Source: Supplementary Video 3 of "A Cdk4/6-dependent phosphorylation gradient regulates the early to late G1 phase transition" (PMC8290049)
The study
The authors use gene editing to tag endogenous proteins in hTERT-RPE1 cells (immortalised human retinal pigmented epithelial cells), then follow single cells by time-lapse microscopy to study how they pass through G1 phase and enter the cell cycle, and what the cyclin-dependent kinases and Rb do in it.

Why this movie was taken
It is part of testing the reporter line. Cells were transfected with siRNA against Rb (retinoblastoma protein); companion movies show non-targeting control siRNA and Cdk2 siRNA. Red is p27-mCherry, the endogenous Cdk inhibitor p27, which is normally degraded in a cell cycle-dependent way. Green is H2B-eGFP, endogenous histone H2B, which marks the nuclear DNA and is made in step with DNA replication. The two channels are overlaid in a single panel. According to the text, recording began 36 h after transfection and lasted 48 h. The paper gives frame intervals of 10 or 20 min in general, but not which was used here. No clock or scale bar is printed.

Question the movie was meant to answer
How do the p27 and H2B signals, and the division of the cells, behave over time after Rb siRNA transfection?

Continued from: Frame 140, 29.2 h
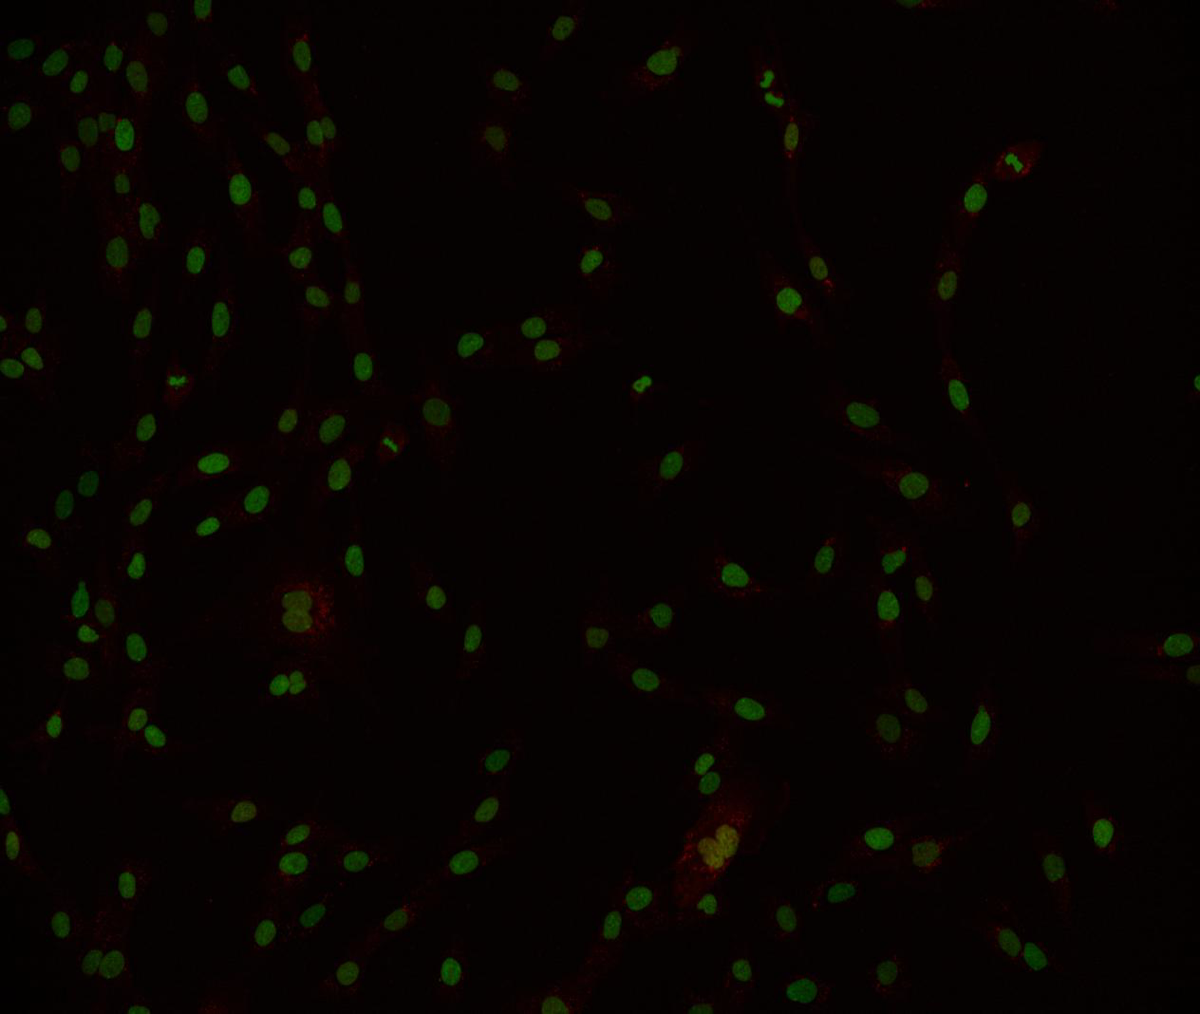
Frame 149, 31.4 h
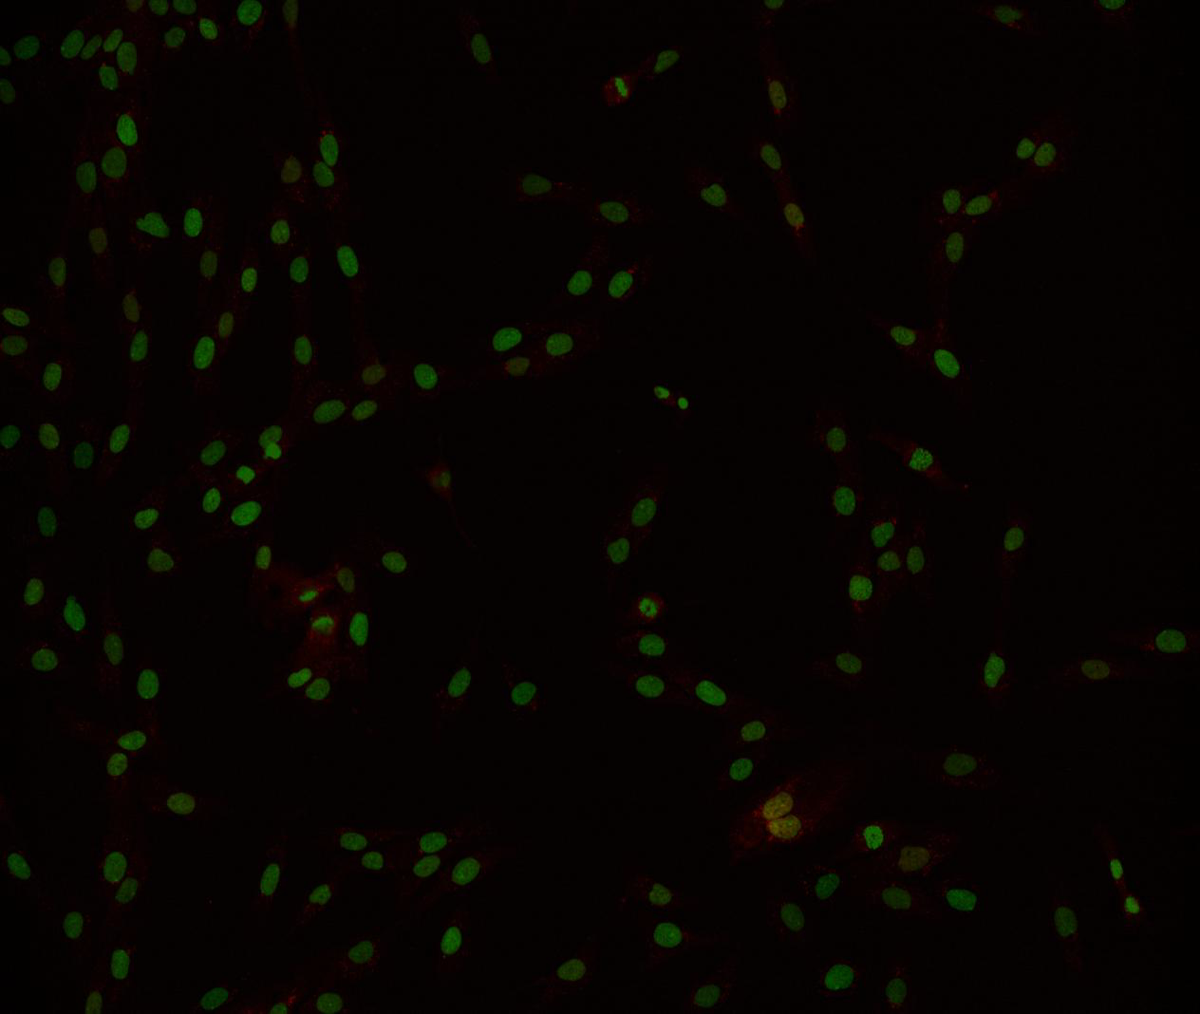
One binucleate cell, the one on the left, enters mitosis, so it was not permanently arrested. Its paired nuclei are intact at 30.4 h, and by 30.7 h their chromatin has condensed into a ragged figure as the cell starts to round up. A single plate forms by 30.9 h, and two separated masses lie in what look like two cell bodies by 31.4 h. Both chromosome sets probably shared one bipolar spindle, which would give two mononucleate tetraploid daughters. Rb loss may have helped this cell through G1, but that is a guess. The lower binucleate cell keeps its p27 and stays undivided.

Ordinary divisions continue: the upper-right metaphase cell separates by 29.4 h and its neighbour by 30.7 h, while new mitotic figures appear at upper centre and centre.

The misshapen central nucleus splits into two tiny, bright bodies by 30.7 h that stay compact at 31.4 h. Fragmentation of a dying nucleus seems likelier than division, though a late, abnormal anaphase is possible.

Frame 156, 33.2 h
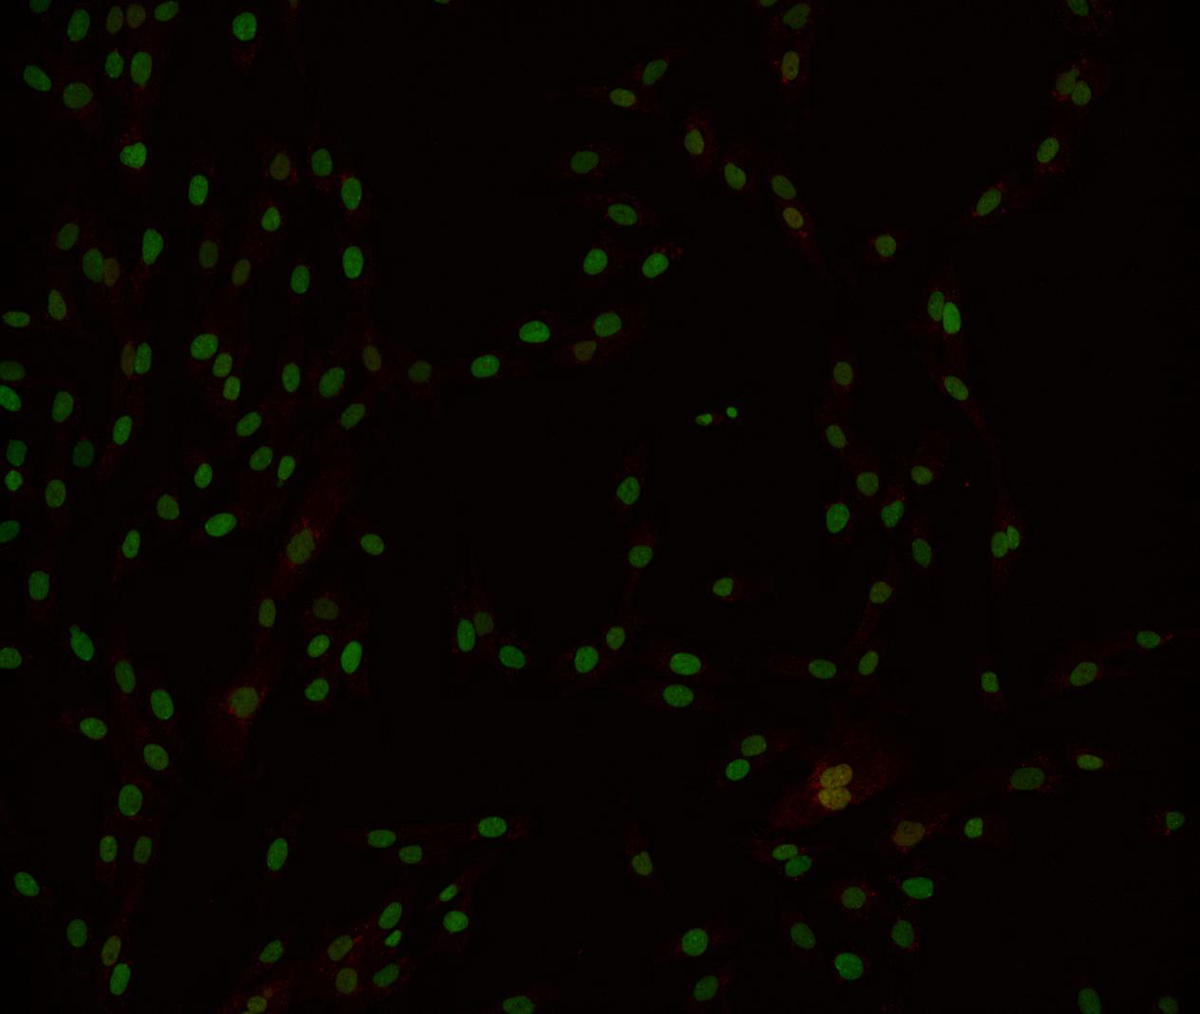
The binucleate cell on the left completes its division. Its two separated chromatin masses have become two large single nuclei by about 31.9 h, and the daughters have moved well apart by 33.2 h. Each holds about half of the parent's summed H2B, which supports the earlier reading that both chromosome sets shared one spindle, probably making each daughter tetraploid, although ploidy was not measured. The lower binucleate cell still holds p27 and does not divide.

Several other cells divide within an hour. An isolated central cell with unusually dim H2B forms a plate by 31.7 h, is in anaphase by 31.9 h, and its daughters migrate far apart by 32.4 h, still apparently joined by a thin process. Bright H2B is therefore not required before mitosis: baseline reporter level varies between cells, so changes within a cell are more reliable.

Few mitotic figures remain at 33.2 h, but a single frame cannot show that division is slowing. The two tiny central bodies stay compact while ordinary daughters expand, favouring nuclear fragmentation over normal division.

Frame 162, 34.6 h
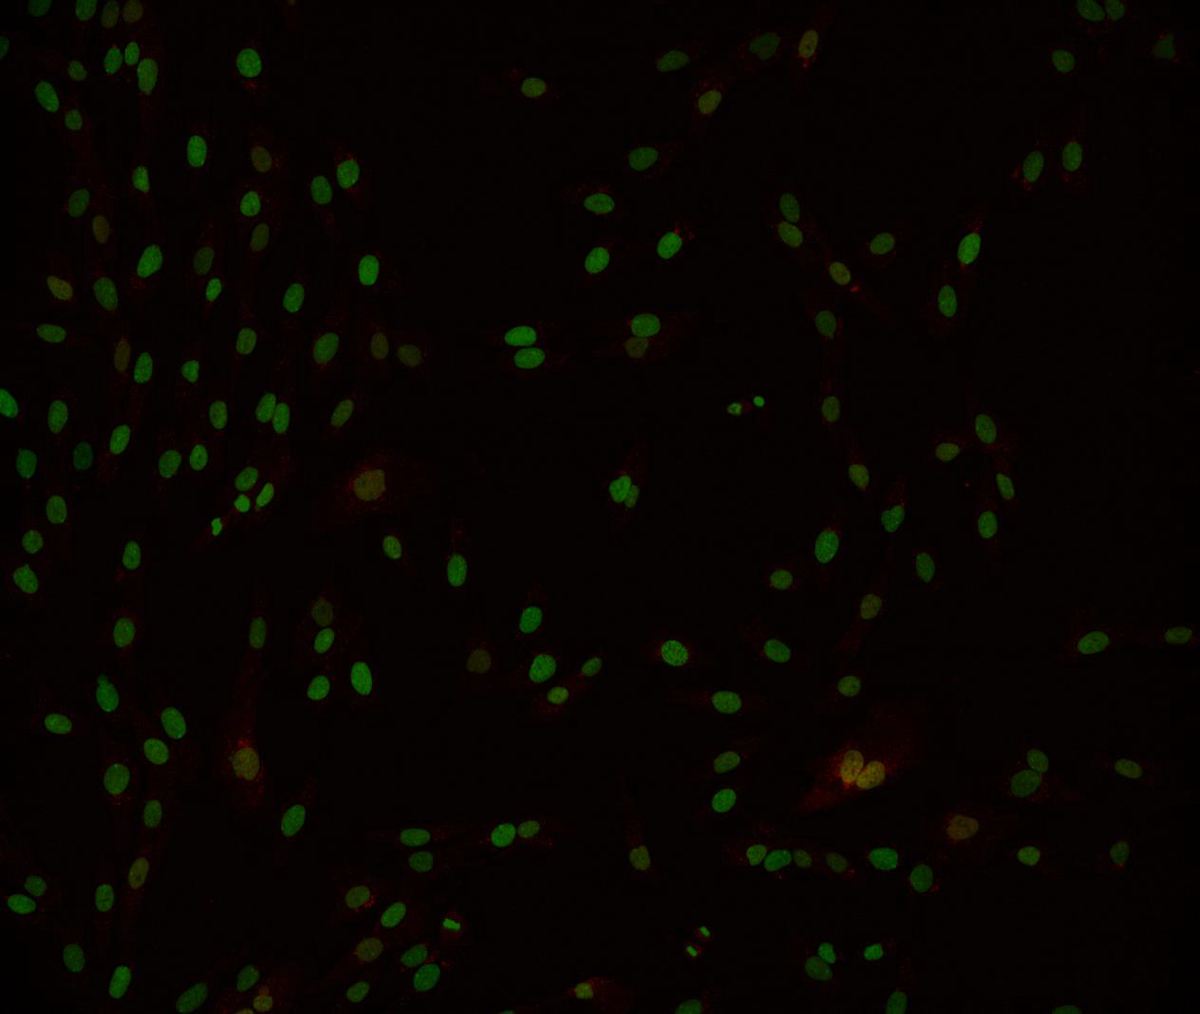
Mitosis continues without easing. Several H2B-bright, p27-poor cells in the left-hand group divide in turn. One still in interphase at 33.6 h has condensed by 33.9 h, forms a plate by 34.1 h, is in anaphase by 34.4 h, and has re-forming daughter nuclei at 34.6 h. At the bottom, another cell is now in metaphase and a neighbour in anaphase.

An isolated central cell goes from interphase to anaphase between 33.4 and 33.9 h. Its daughters then respread along the narrow track of neighbouring processes, one reaching the cell above and the other the group below by 34.6 h. Such fast separation is probably daughters migrating as they reattach.

The two large daughters of the left binucleate cell move further apart and show a higher p27-to-H2B ratio, up from about 0.6 to 1.0, consistent with p27 rebuilding in G1 despite Rb siRNA. The lower binucleate cell stays undivided and p27-high. The two tiny central bodies have not expanded after four hours, further favouring fragmentation.

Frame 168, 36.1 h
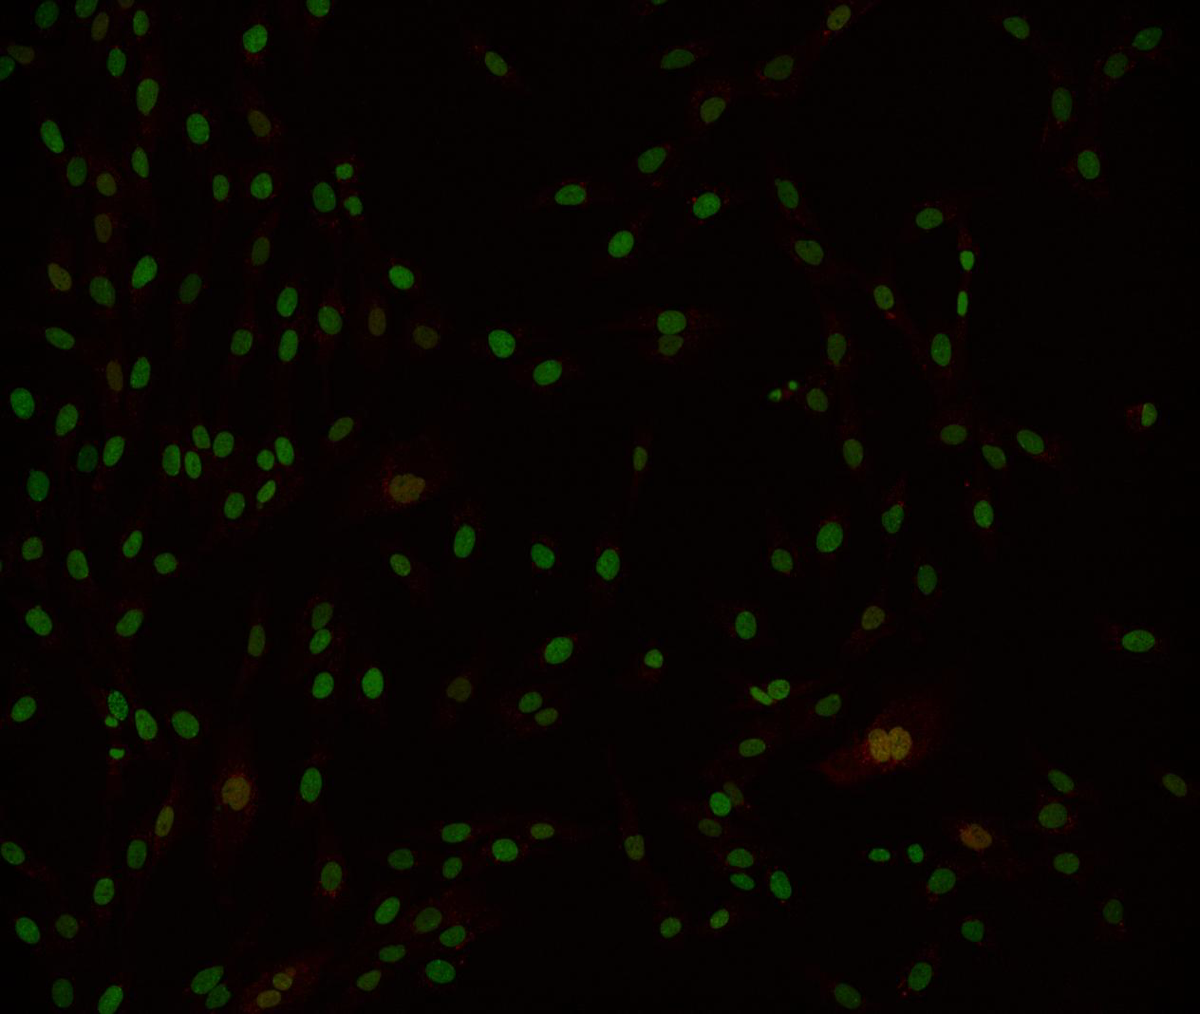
Mitosis continues in widely separated parts of the field, so cells that cleared p27 earlier are still reaching the end of G2. Three H2B-bright, p27-poor cells, in the upper-left group, the upper right and the lower right, still have interphase nuclei at 35.1 h. All three have chromosome plates at 35.6 h, separated chromatin at 35.9 h and compact daughter nuclei by 36.1 h. With no contact between them, a local signal is unlikely, and the shared timing is probably chance among many late-G2 cells. A lower-left cell follows, from a plate at 35.9 h to separated chromatin at 36.1 h.

A cell near the lower centre divides first, in anaphase by 34.9 h, and its daughters then migrate far apart.

The left binucleate cell's two daughters, still large and p27-positive, look more like cells in G1 than cells about to replicate. The lower binucleate cell keeps high p27 and stays undivided. The two tiny bodies remain compact, still favouring fragmentation.

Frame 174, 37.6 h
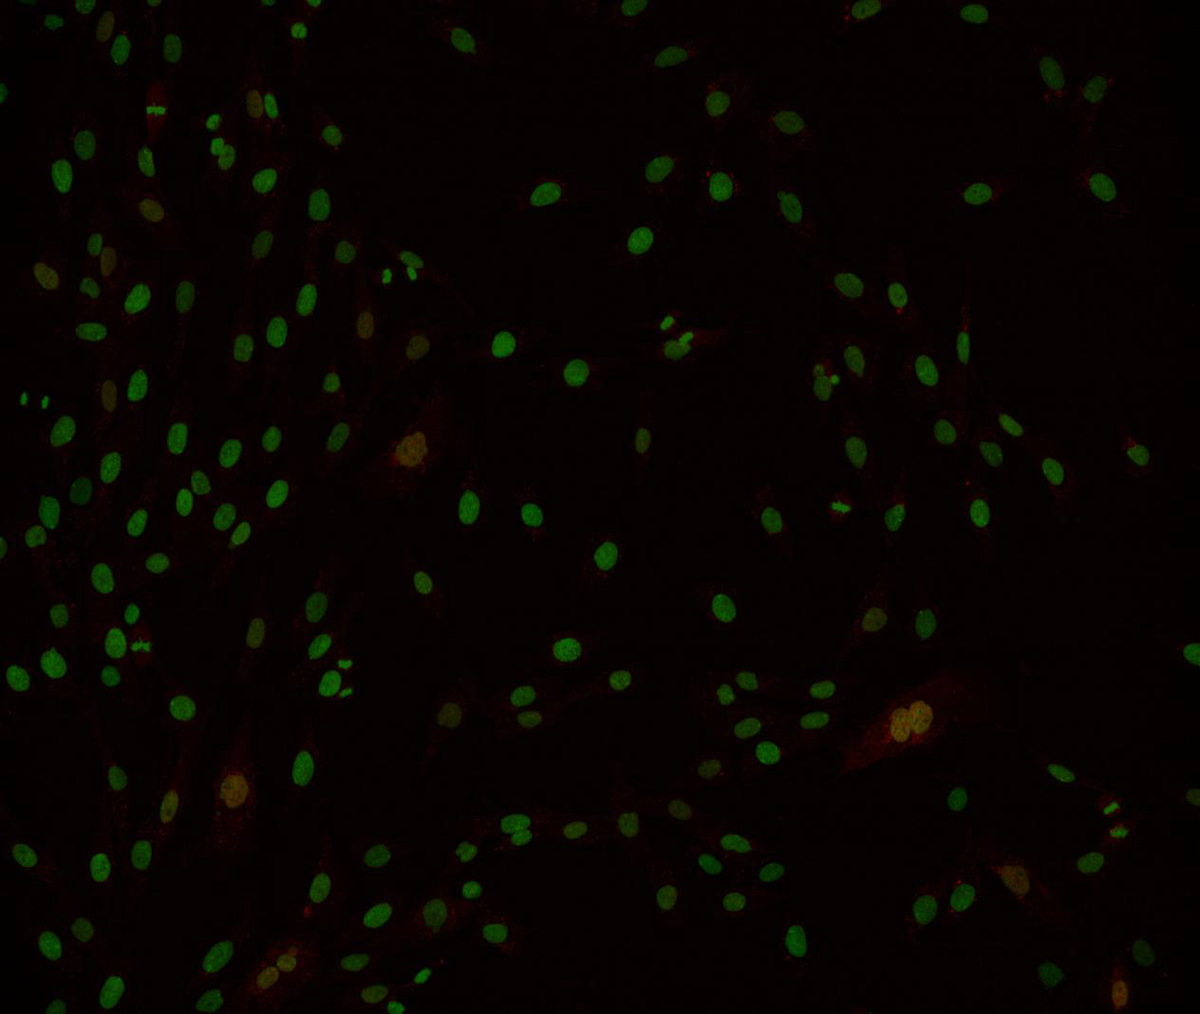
Mitoses continue across the field, so the supply of cells reaching the end of G2 is not yet exhausted. In the left-hand group, two H2B-bright, p27-poor cells still have interphase nuclei at 36.9 h. Their chromatin condenses by 37.1 h, gathers into a compact figure by 37.4 h and has separated by 37.6 h, and another nearby cell goes from interphase at 37.4 h to a plate at 37.6 h. A cell there that reached anaphase at 36.9 h has re-formed daughter nuclei by 37.1 h.

At upper centre, one of two closely apposed nuclei condenses at about 37.1 h and is in anaphase by 37.6 h, while the other stays in interphase. They are therefore almost certainly separate cells: in the left binucleate cell, both nuclei condensed together, as a shared cytoplasm with common Cdk1 activity would predict.

The lower binucleate cell and the two large probable tetraploid daughters keep p27 and stay undivided. The tiny central bodies, still compact, now lie against a neighbour's nucleus; whether they are being engulfed cannot be seen.

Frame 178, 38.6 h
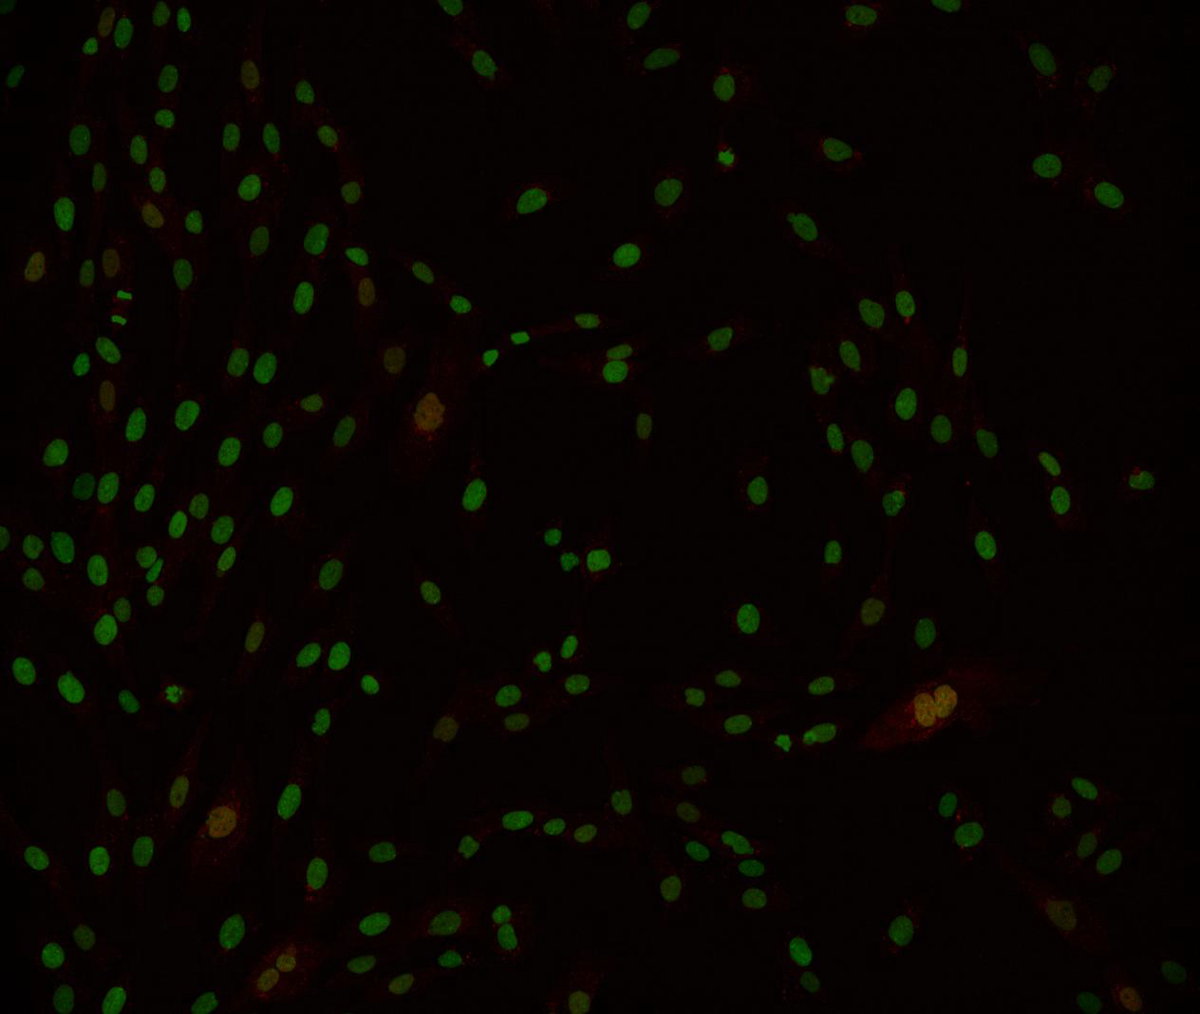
Cells continue to complete the cycle, and condensation to sister separation is again the quick phase. Two H2B-bright, p27-poor central cells still have interphase nuclei at 37.6 h, reach a plate by 37.9 h and split by 38.1 h, and their daughters have re-formed nuclei by 38.6 h. To their upper left, another follows about 15 minutes later. In the left-hand group, one cell condenses at 38.1 h, has scattered chromosomes at 38.4 h and is in anaphase at 38.6 h, consistent with prompt chromosome alignment and APC/C activation. New mitotic figures at lower left and upper centre show that more cells are leaving G2.

Low p27 on entry to mitosis still fits its earlier degradation. A large p27-positive cell at lower right dims from about 38.1 h, but its H2B dims and blurs at the same time, so a change of focus explains this better than p27 loss. The lower binucleate cell and the two probable tetraploid daughters keep p27 and stay undivided. The tiny fragments now merge with the neighbouring nucleus's outline, so overlap cannot be told from engulfment.

